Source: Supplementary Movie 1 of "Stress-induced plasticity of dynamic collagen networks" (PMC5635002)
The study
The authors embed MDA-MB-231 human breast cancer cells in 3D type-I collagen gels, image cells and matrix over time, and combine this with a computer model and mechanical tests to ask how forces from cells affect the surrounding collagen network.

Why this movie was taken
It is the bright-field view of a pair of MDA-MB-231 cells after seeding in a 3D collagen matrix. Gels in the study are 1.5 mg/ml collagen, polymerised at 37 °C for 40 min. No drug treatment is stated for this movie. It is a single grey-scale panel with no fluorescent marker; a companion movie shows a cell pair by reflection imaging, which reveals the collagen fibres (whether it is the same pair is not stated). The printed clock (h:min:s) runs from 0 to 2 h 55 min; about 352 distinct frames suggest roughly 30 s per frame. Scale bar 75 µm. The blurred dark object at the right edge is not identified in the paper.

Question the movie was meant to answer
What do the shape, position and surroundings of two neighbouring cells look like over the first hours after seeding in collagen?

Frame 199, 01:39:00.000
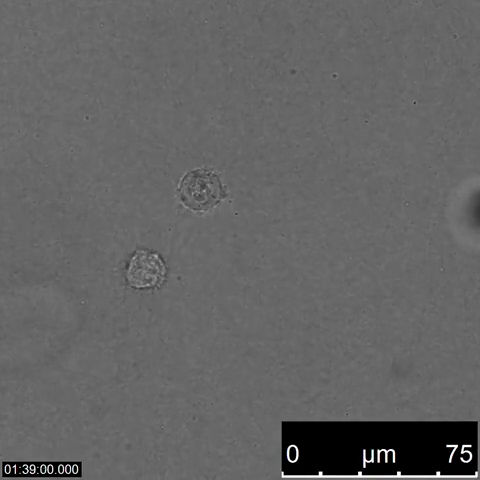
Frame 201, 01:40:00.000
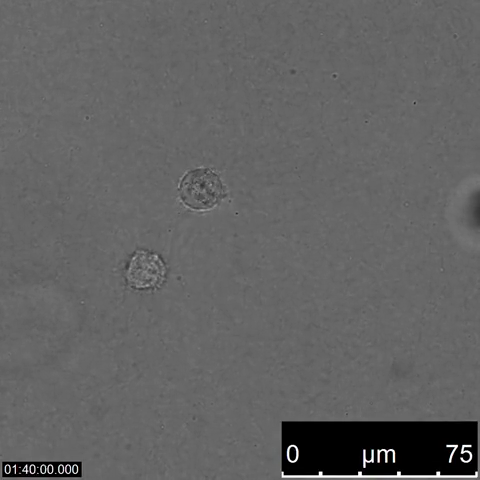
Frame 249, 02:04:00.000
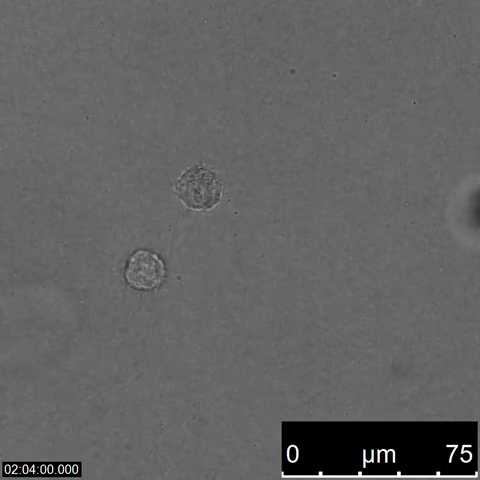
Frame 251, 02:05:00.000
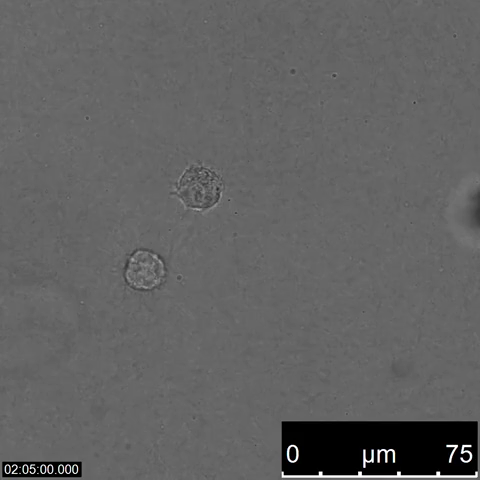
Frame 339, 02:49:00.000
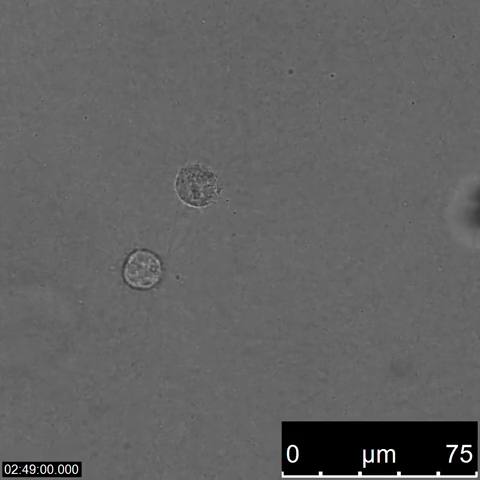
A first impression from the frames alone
A collagen strand strengthens between cells that never elongate and outlasts their probes. Seen: a faint oblique streak between the cells is more continuous by 95-99 min and plainer from about 135 min to the end, while protrusions come and go and the lower cell becomes smooth. The notes place a reflection-imaged collagen strand at the same site, and specks there keep a 0.5-1 µm shift. Known: contractile neighbours can align and densify collagen between them. Inference: rounded cells, with no stable front, may build a tether through small cumulative pulls that become partly plastic, or through a steady low tension that does not need visible spikes.

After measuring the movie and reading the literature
Round cancer cells bundle collagen between them
Two round breast cancer cells gather a dense collagen band between them over three hours; the paper that made the movie reports this as its main result.

The two tests this claim most needs cannot be run on these movies: traction is never released, so permanence is untested, and no movie shows a single cell. What follows is one pair in one plane.

Contracting cells in a fibrous gel pull fibres into line and pack them where their pulls meet. The first reader saw a faint streak between two round cells and proposed such a tether. That is right, but it is the result the source paper was written to report.

In bright field the streak is barely visible. Its contrast is no greater than random lines. Texture running along the cell-to-cell axis does become more marked after about 99 min, but 1 of 18 other directions gains more. Movie 2, the same pair by reflection, settles its identity. Density on the bridge climbs from z 3.5 to about 6 by half an hour and 8-8.6 after two hours, and 0 of 18 other directions grows as much. Until 66 min one or two other directions were often just as dense. Fibres on the axis are best aligned early and less so later. So the band gets denser, not straighter, and does not start at 95 min.

Both cells stay round. 'Outlasts their probes' is not supported: only 1 of 2 cells quiets, and the focal plane drifts toward its cap, so some smoothness may be optical. Growth did not follow rim activity (rho 0.08), a null without a positive control. The 0.5-1 µm shift was not reproduced by window displacements. The second half of the file repeats the first.

The paper cites Movies 1 and 2 with Fig. 1, says the cells remain rounded, and plots a rise with a plateau after about an hour. Cytochalasin-D leaves much of the bundle and the permanent fraction nears one by 3 h. Roundness and alignment are plotted too, though alignment there does not fall as it does here. In the needle movies I measured the expected history: alignment returned to baseline after a 10-min dwell (0.19, 0.53, 0.17) but not after an hour (0.15, 0.54, 0.31), as Supplementary Fig. 5 shows. Outside the paper, PMC6472805 describes the reader's cumulative pulls: protrusions of this cell line repeatedly recruit collagen, partly irreversibly.

Left open is whether steady tension or repeated probing does most of the work. A z-stack time-lapse with an actin label, with protrusions suppressed while contractility is kept, would tell. The finding is real, but ordinary for this paper.

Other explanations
1. Focus drift makes an existing bundle look plainer. For: far-field texture changes steadily and the lower cell is cut nearer its cap; a single plane cannot separate this from growth. Against as sole cause: 0 of 18 other directions grow as much in reflection. Contributor to the late bright-field change about 50%; sole cause about 10%.
2. Gel texture or compression noise. For: bright-field line contrast is in the random range and 1 of 18 directions gains as much order. Against: reflection z above 8. Under 5% for the band itself.
3. Repeated protrusion pulls build it. For: protrusions are present, and the mechanism is published in this cell line. Against: no relation of growth to rim activity (rho 0.08), a weak test. About 25%, undecided.
4. Steady low tension without visible spikes. For: late density holds while the lower rim quiets. Against: that quieting is confounded by focus and 1 of 2 cells stays active. Undecided.
5. Thin cell extension, not collagen. Against: reflection shows many separate fibres. Under 5%.

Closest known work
PMC5635002 (opened), the source: same movie, same band, rounded cells, plasticity tested by Cytochalasin-D and needles. Left as new: only the weak null between growth and rim activity in one pair.
PMC6472805 (opened at passages), nearest other: MDA-MB-231 in collagen including 1.5 mg/ml; repeated protrusion pulls recruit fibres, displacement plateaus over hours, partly irreversible after decellularisation. Same as the reader's 'cumulative pulls'; differs in measuring collagen around cells, not a strand between a pair.
PMC11244807 (abstract only): model of densified bands joining distant cells.
PMC2691583 (abstract only): strain aligns and densifies collagen without cells.

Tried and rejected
Bright-field line contrast as proof of the strand: no signal above random lines. Raw reflection dF/F as a time course: baseline oscillates, replaced by random-band z and background-SD measures. Second half of the file as a repeat: same images re-encoded. Speck shift of 0.5-1 µm: not reproduced by window displacements. Step-wise growth with protrusion bursts: no correlation. Progressive alignment of the strand: order falls in reflection.

